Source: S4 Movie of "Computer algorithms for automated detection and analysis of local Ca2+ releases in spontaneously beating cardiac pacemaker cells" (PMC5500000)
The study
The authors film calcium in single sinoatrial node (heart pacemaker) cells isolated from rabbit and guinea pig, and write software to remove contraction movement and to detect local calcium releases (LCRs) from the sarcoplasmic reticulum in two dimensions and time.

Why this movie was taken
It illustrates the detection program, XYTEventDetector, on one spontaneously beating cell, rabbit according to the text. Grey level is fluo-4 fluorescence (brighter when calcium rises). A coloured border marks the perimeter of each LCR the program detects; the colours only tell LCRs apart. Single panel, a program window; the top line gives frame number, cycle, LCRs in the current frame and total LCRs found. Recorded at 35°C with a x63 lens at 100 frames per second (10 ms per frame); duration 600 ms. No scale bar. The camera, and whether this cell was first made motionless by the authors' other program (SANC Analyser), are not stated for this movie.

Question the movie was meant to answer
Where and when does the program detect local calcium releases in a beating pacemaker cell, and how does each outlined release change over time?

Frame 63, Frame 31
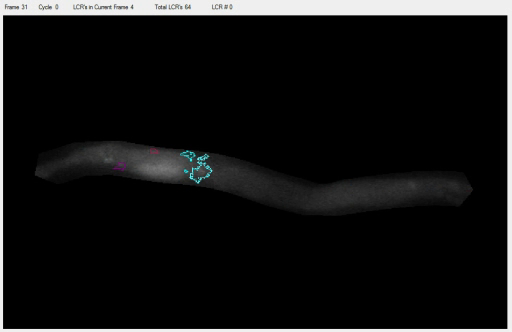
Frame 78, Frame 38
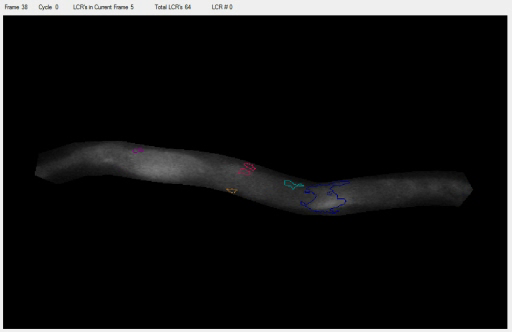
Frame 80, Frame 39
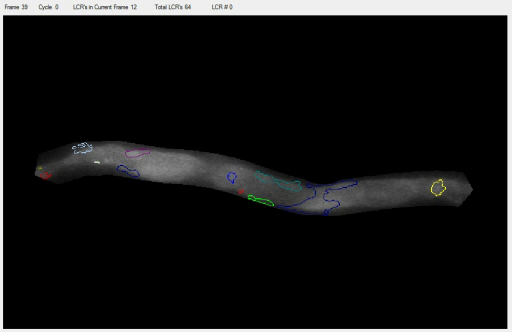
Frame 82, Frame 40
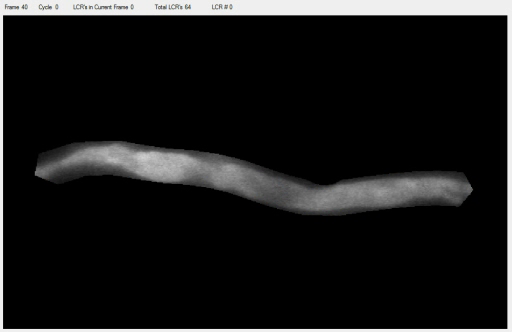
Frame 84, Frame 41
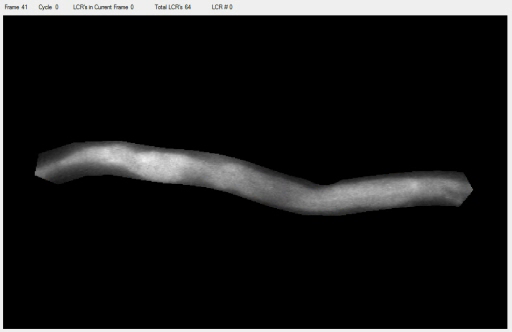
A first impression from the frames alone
The nuclear edge is the first site to show release after both beats, at a similar delay. In the complete cycle, the first marks to recur and then grow sit on this edge at clock Frames 27-29, about 200-220 ms after the upstroke at Frame 7. They lead into a release that is measurable by Frames 30-31. After the second upstroke (Frame 39), the first clear brightening, nearly 20%, appears on the same edge at Frame 59, about 200 ms later. Mid-cell and bend releases came only 270-280 ms after the first upstroke. The notes stress that the Frame 59 patch is stronger than before, but the timing is also close. Inference: perinuclear clusters may reload or recover first and act as a local early timer. SR near the nucleus, local phosphorylation or simply thicker cytoplasm could favour them. Two cycles, one of them truncated, cannot separate this from chance.

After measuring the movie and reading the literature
Nuclear edge is not clearly the first release site
In overlay-free copies of the same recording of one cell, the edge beside the putative nucleus was the sole first place to release calcium after 0 of 2 beats: weaker releases elsewhere came before it, and its delay, 230-280 ms after the first beat and 200 ms after the second, cannot be called constant or different from two beats.

The tests this claim needs come first: many cycles, a second cell, and a dye for the nucleus or stores. None can be run on these files. The evidence is one cell and two beats, the second cut off.

A pacemaker cell's stores release calcium locally between beats. The first reader proposed that the edge beside the putative nucleus releases first after each beat, at a similar delay, and could be a local early timer.

S4 has detector borders burnt over the pixels at issue. By eye, S2 and S3 show the same recording without marks, so I measured those. The upstrokes are at clocks 7 and 39.

The late event is real. At clock 59 the upper edge is 34% above its extrapolated decay in S3 and S4, and the patch is in raw S2. It is not alone: a bend site is 12% high at clock 58 and 23-24% high at 59, and the lower edge rises 13%. The clock 58 bend blob is small enough to be noise by size alone; its growth at 59 and presence in S2 support it.

In the first cycle the edge marks at clocks 27-29 have no blob above threshold under them in clean pixels. A mid-cell release is detectable at clocks 23-24 and one in the right arm at 29, before the large nuclear-region release at 30-32. Both are weak. The edge joins weakly at 30-31 and clearly at 33-35. Its delay is thus 230-280 ms against 200 ms in the second beat, and two values cannot settle whether that is similar.

So the edge was the sole first site in 0 of 2 beats. Against my reading: the first large release of beat 1 was in the nuclear region, the strongest patch at clock 59 was on its edge, and weak residuals on the left upper edge appear in both cycles (clocks 21-22 and 50-54). I read those as slow decay, but did not prove it.

What is seen is release at several sites in variable order. Variable, stochastic release timing is already described by whole-cell camera work in rabbit pacemaker cells (PMC3695077). The source describes heterogeneous small-early and large-late releases and tabulates mean rabbit periods of 127-230 ms for this camera type, if S4 used it; I found no site-order analysis. Early perinuclear recovery remains possible but untested. S1 could not be resolved and S5 has one cycle.

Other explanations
1) Perinuclear stores recover first and act as a local timer (about 10%). For: nuclear-region release at 230 ms in beat 1 and edge patch at 200 ms in beat 2. Against: mid-cell, right arm and bend are earlier or level; nucleus not stained, store not measured.
2) The clock 27-29 marks are detector threshold noise or slow decay, not release (about 70% for those marks). For: no blob in clean pixels; the program subtracts the cell average, and the whole nuclear region runs positive in my residual maps. Against: 1.09 at (172,151) at clock 29. Settings for this movie are not stated.
3) Motion or warp artefact at clock 59 (<5%): it is in raw S2 as well as S3 and S4.
4) Thicker or brighter cytoplasm makes events near the nucleus easier to see: possible, untested.

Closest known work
Nearest, opened by keyword: PMC3695077, rabbit pacemaker cells with a 2D camera; stochastic LCR timing, cycle-to-cycle variation, early and late LCRs. Same: variable timing over the whole cell. Differs: no perinuclear or first-site analysis in the passages returned. Left as new: nothing shown.
PMC11592670 (opened by keyword): ryanodine receptor cluster network; no perinuclear finding in passages returned.
PMC5612473 (opened by keyword): guinea pig LCRs; no nucleus passage returned.
PMC7003656 (abstract only, not opened): sparse SR in a thin peripheral band.
PMC5500000: source, opened.

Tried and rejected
S4 greys under coloured marks (contaminated; S3 used). Pixel ratio to cell median (biased upward over the slowly decaying nuclear region). S3-S4 best-match frame test (dominated by intensity scale and compression; clock headers used). First-release mapping in S1: first run selected white page, corrected run fell on debris and the first allowed frame; discarded. S5 not measured. Fig 6 not opened.

